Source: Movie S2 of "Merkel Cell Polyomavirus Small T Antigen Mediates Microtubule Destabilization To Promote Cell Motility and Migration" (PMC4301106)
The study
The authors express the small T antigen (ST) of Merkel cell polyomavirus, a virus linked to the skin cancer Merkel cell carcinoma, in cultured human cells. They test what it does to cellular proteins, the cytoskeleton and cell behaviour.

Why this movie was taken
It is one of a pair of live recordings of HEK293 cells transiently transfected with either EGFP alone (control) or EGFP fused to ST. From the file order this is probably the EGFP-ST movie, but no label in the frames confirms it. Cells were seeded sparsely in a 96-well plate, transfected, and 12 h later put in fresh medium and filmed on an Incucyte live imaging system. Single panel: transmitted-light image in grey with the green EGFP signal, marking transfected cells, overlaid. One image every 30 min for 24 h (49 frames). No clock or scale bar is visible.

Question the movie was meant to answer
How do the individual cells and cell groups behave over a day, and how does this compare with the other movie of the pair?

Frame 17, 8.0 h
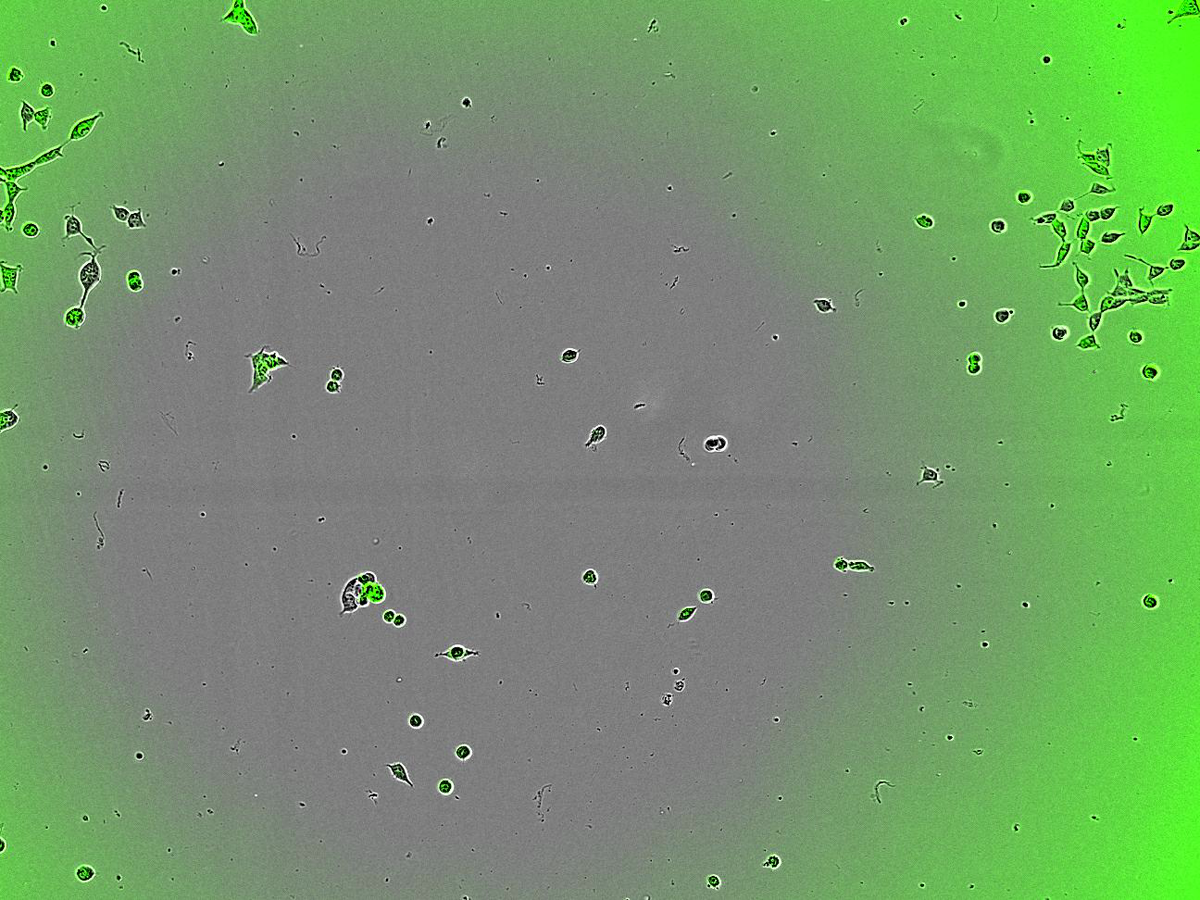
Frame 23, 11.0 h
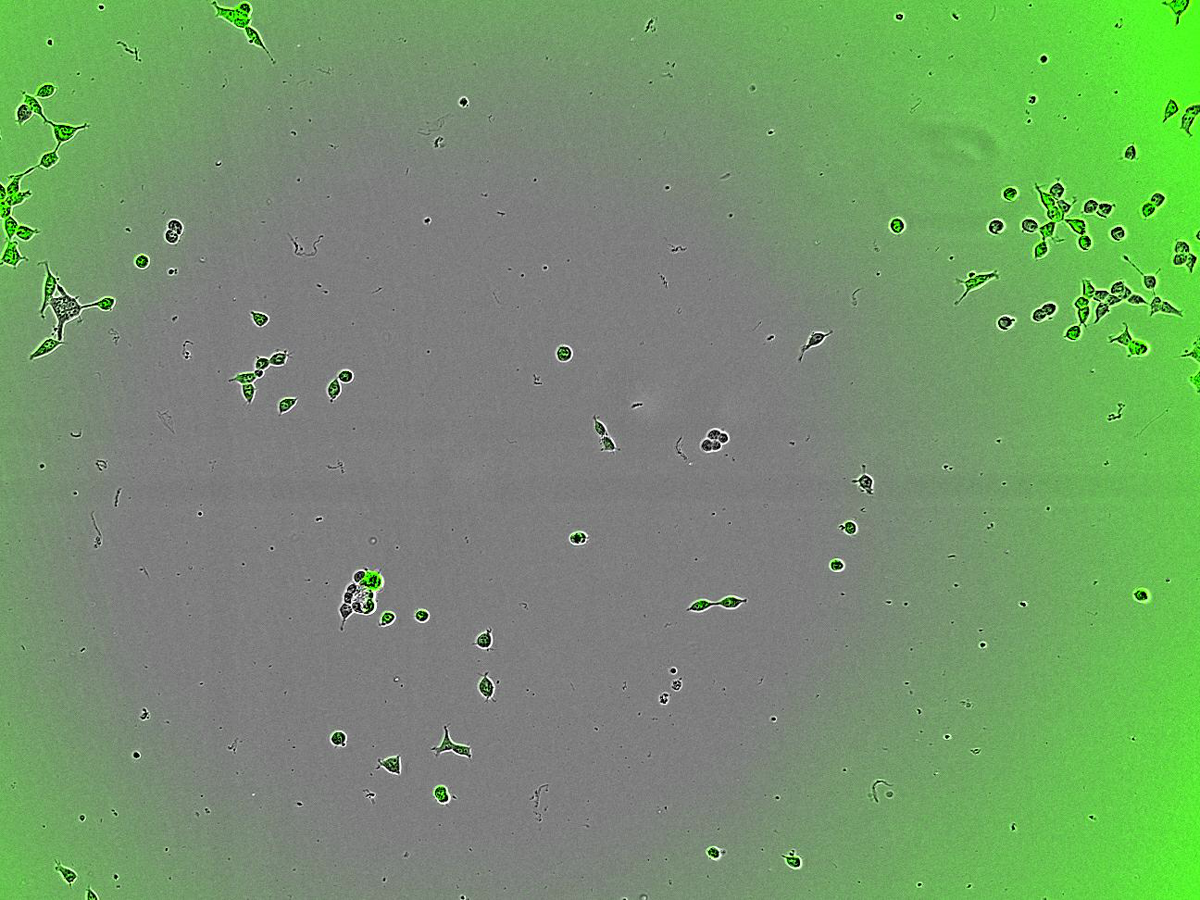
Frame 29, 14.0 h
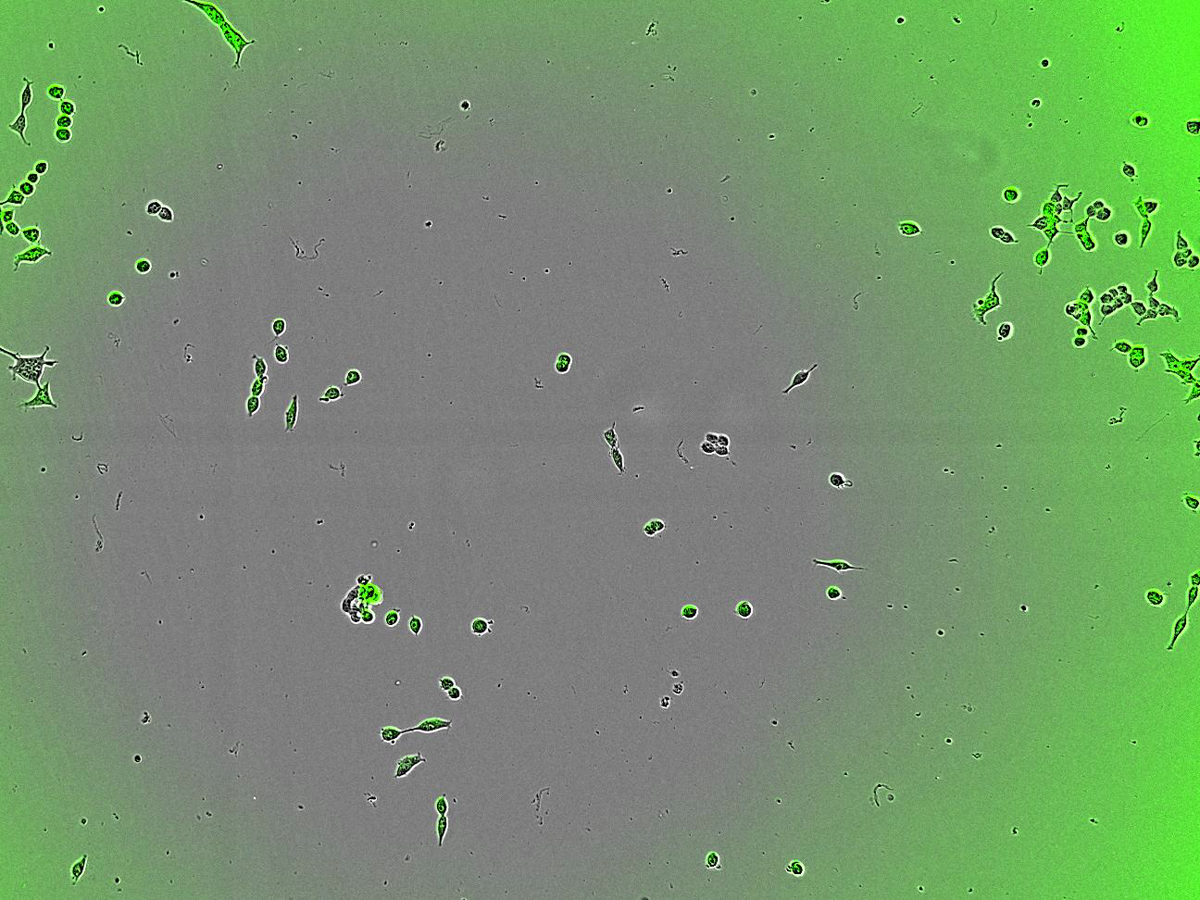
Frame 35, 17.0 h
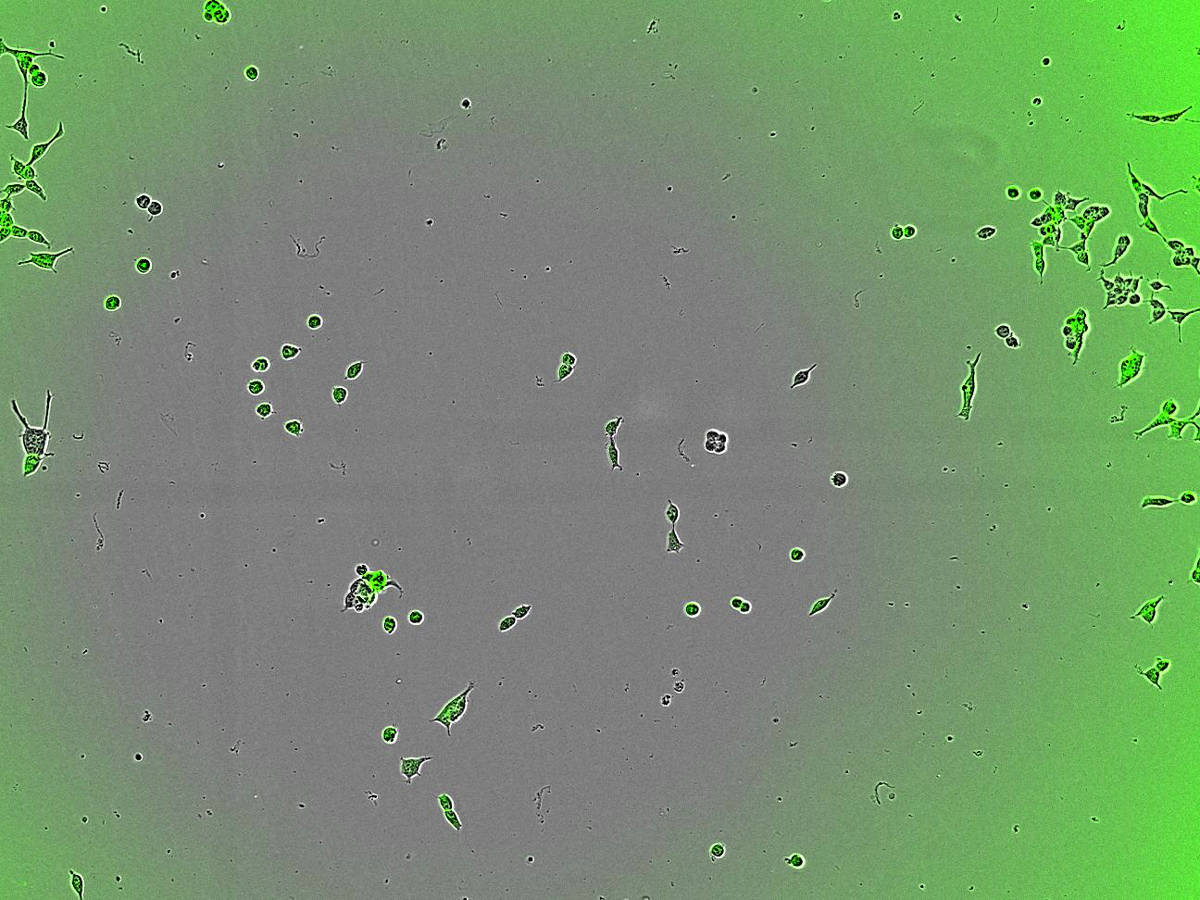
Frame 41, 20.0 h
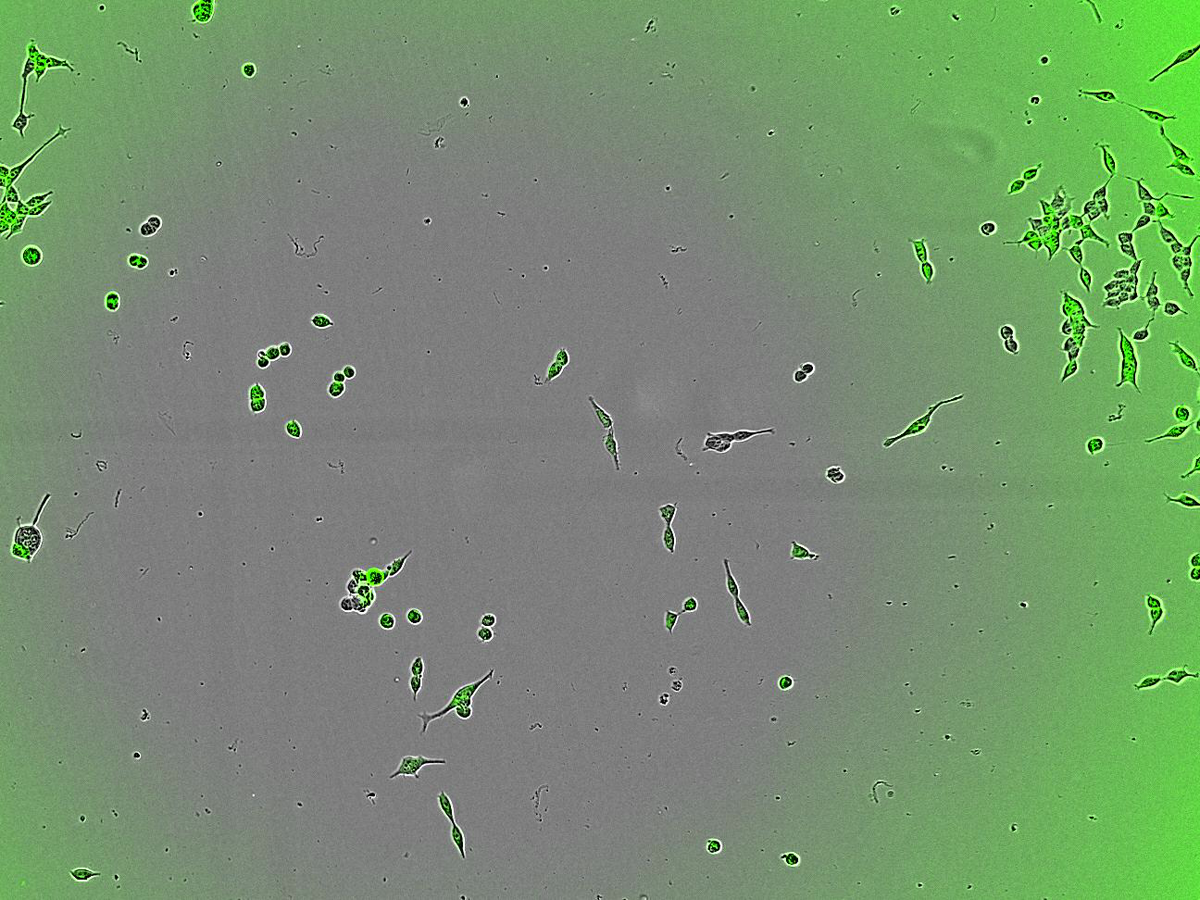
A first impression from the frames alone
One EGFP-positive cell's doublet becomes one body, migrates as a polarised cell for hours, then rounds and becomes three-lobed about 15 h later without completing division. Seen: a doublet at 7.5-8 h, one tapered outline by 9-9.5 h, a long slender cell with a thin tail at 17-20 h, round at 21 h, briefly re-spread, three lobes at 23 h and one elongated body at 24 h. Inference: this fits failed cytokinesis giving a tetraploid or binucleate cell, then a multipolar attempt at the next mitosis. That would link two consecutive failures in one lineage and show that failed cytokinesis does not stop polarised migration. The roughly 15 h interval would also mean no long tetraploid arrest.

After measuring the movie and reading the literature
Dividing cell rejoins, travels, later becomes three-lobed
In a film of human cells probably making a Merkel cell polyomavirus protein, one cell starts to divide, its halves look like one body again that crawls about for some 12 hours, and it then briefly shows three lobes that do not separate.

The tests that would settle this, nuclear and membrane labels at short intervals and a matched control count, cannot be run here. What follows rests on outlines seen every 30 min.

A green HEK293 cell near the upper-right group rounds at 7.0 h, is a doublet at 7.5-8 h and two spread bodies with a waist at 8.5 h, and has one outline from 9-9.5 h. It behaves as one cell until 20.5 h, meets a particle that is seen on it in most later frames, touches and leaves a neighbour, and becomes a long tailed spindle. It contracts at 21 and 22 h, re-spreading between, shows three deep lobes at 23.0 h, is one oval at 23.5 h and one elongated body at 24 h. The description is right.

Late cytokinesis failure best explains the first event (about 70%). A nearby pair keeps a waist for hours and parts at 22.5 h, whereas the focal cell shows one contour for about 12 h. Of nine isolated divisions that I could follow clearly in the viewed regions, three became one body, two of them for 10 h or more and one only briefly; six or more pairs stayed distinct. The tally is not blind or exhaustive. Against it, apposed cells can look single for a while: one such body in the EGFP film turns out to be two cells, and a known clump in this film looks nearly single for a frame. The 1.5-fold larger contracted area excludes loss of a sister but not two apposed sisters. Binucleate or tetraploid state is inference.

The second event is one cell only. Three equal lobes about one cycle later fit a multipolar division that regresses, but no round metaphase frame was caught, the cell had contracted twice without dividing, and another large cell becomes lobed, merges, rounds and spreads undivided within about 5 h. I put it at 45%. Two consecutive failures and absence of a tetraploid arrest are not established. Polarised movement after the first event is seen in this one cell.

An effect of ST is untested. The EGFP film gave one clearly followed isolated division, normal, and large round bodies are no rarer there (13 of 362 against 7 of 324).

The passages read, Fig. 2A and the supplement report only motility and dissociation. The sequence is known: PMC4891019 shows cytokinesis regression followed by division into three and fusion, and PMC3208627 shows tetraploid cells entering mitosis. What remains new is one unlabelled example in this setting. A blinded, labelled count in isolated EGFP and EGFP-ST cells is the next step.

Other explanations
1. Two apposed sisters moving together, about 20%. For: sister pairs here stay attached for hours; apposed cells can look single for up to about 2 h in these films. Against: the focal cell shows no lasting waist over about 12 h.
2. Re-fusion after completed abscission, about 5%. Not separable from late regression at 30 min sampling.
3. Three lobes are interphase contraction or blebbing, about 45% for the second event. For: contraction cycles at 43 and 45, the large right-hand cell. Against: few, equal, deep lobes.
4. Two apposed cells, one of which divides, giving three lobes, about 5%. For: it would give three bodies without multipolarity. Against: one elongated outline at frame 49.
5. Early cell death, about 5%. Against: re-spreads by frame 49; only 1 h of follow-up.
6. Swap or fusion with the neighbour at frame 26, about 5%. Against: carried particle, neighbour persists.
Cause: spontaneous HEK293 failure or transfection/sparse-plating stress is as good as ST, because there is no usable control count.

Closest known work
Nearest, opened in passages: PMC4891019. Chrysotile-treated RPE-1 and LC-HK2 cells show cytokinesis regression into binucleate cells, which later enter multipolar mitoses, some dividing in three followed by cell fusion. Same: the whole two-step sequence. Differs: cause and cell line, with direct evidence there. Left as new here: only one unlabelled example in an ST-transfected field, plus continued polarised movement after the first event.
PMC3208627, opened in passages: tetraploid cells enter mitosis regardless of p53 and are more often multipolar when p53 is abnormal. Same: no tetraploid arrest. Differs: drug-induced. That HEK293 p53 is impaired by adenovirus E1B is established knowledge.
PMC5355243, PMC6721694: abstracts only, cytokinesis failure then multipolar division under asbestos or heat.
PMC8781562: opened by keyword, no match. Searches for MCPyV ST with cytokinesis, centrosome or multinucleation found no direct report here. I recall a 2017 Oncogene paper on MCPyV ST and genome instability but could not retrieve it; a lead only.

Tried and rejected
Automatic tracking jumped to a non-green cell from frame 25; later values discarded. Hand-checked positions replaced it, but frames 25-26 still picked the wrong body and 30-31 merged with a touching cell; those are not used.
Automatic waist ratio missed the obvious doublets at 16-17 (0.99-1.00), so it is no evidence for or against; the single-outline claim rests on zoomed images by eye.
EGFP intensity is unusable: compression blocks and green vignette.
Large round bodies (480 px or more): 7 of 324 in main, 13 of 362 in EGFP. This goes against an ST-specific excess, though several are clumps.
EGFP movie: lobed green body at frames 16-25 looks like overlapping cells; one isolated cell divides normally; one apparently single body proves to be two cells.

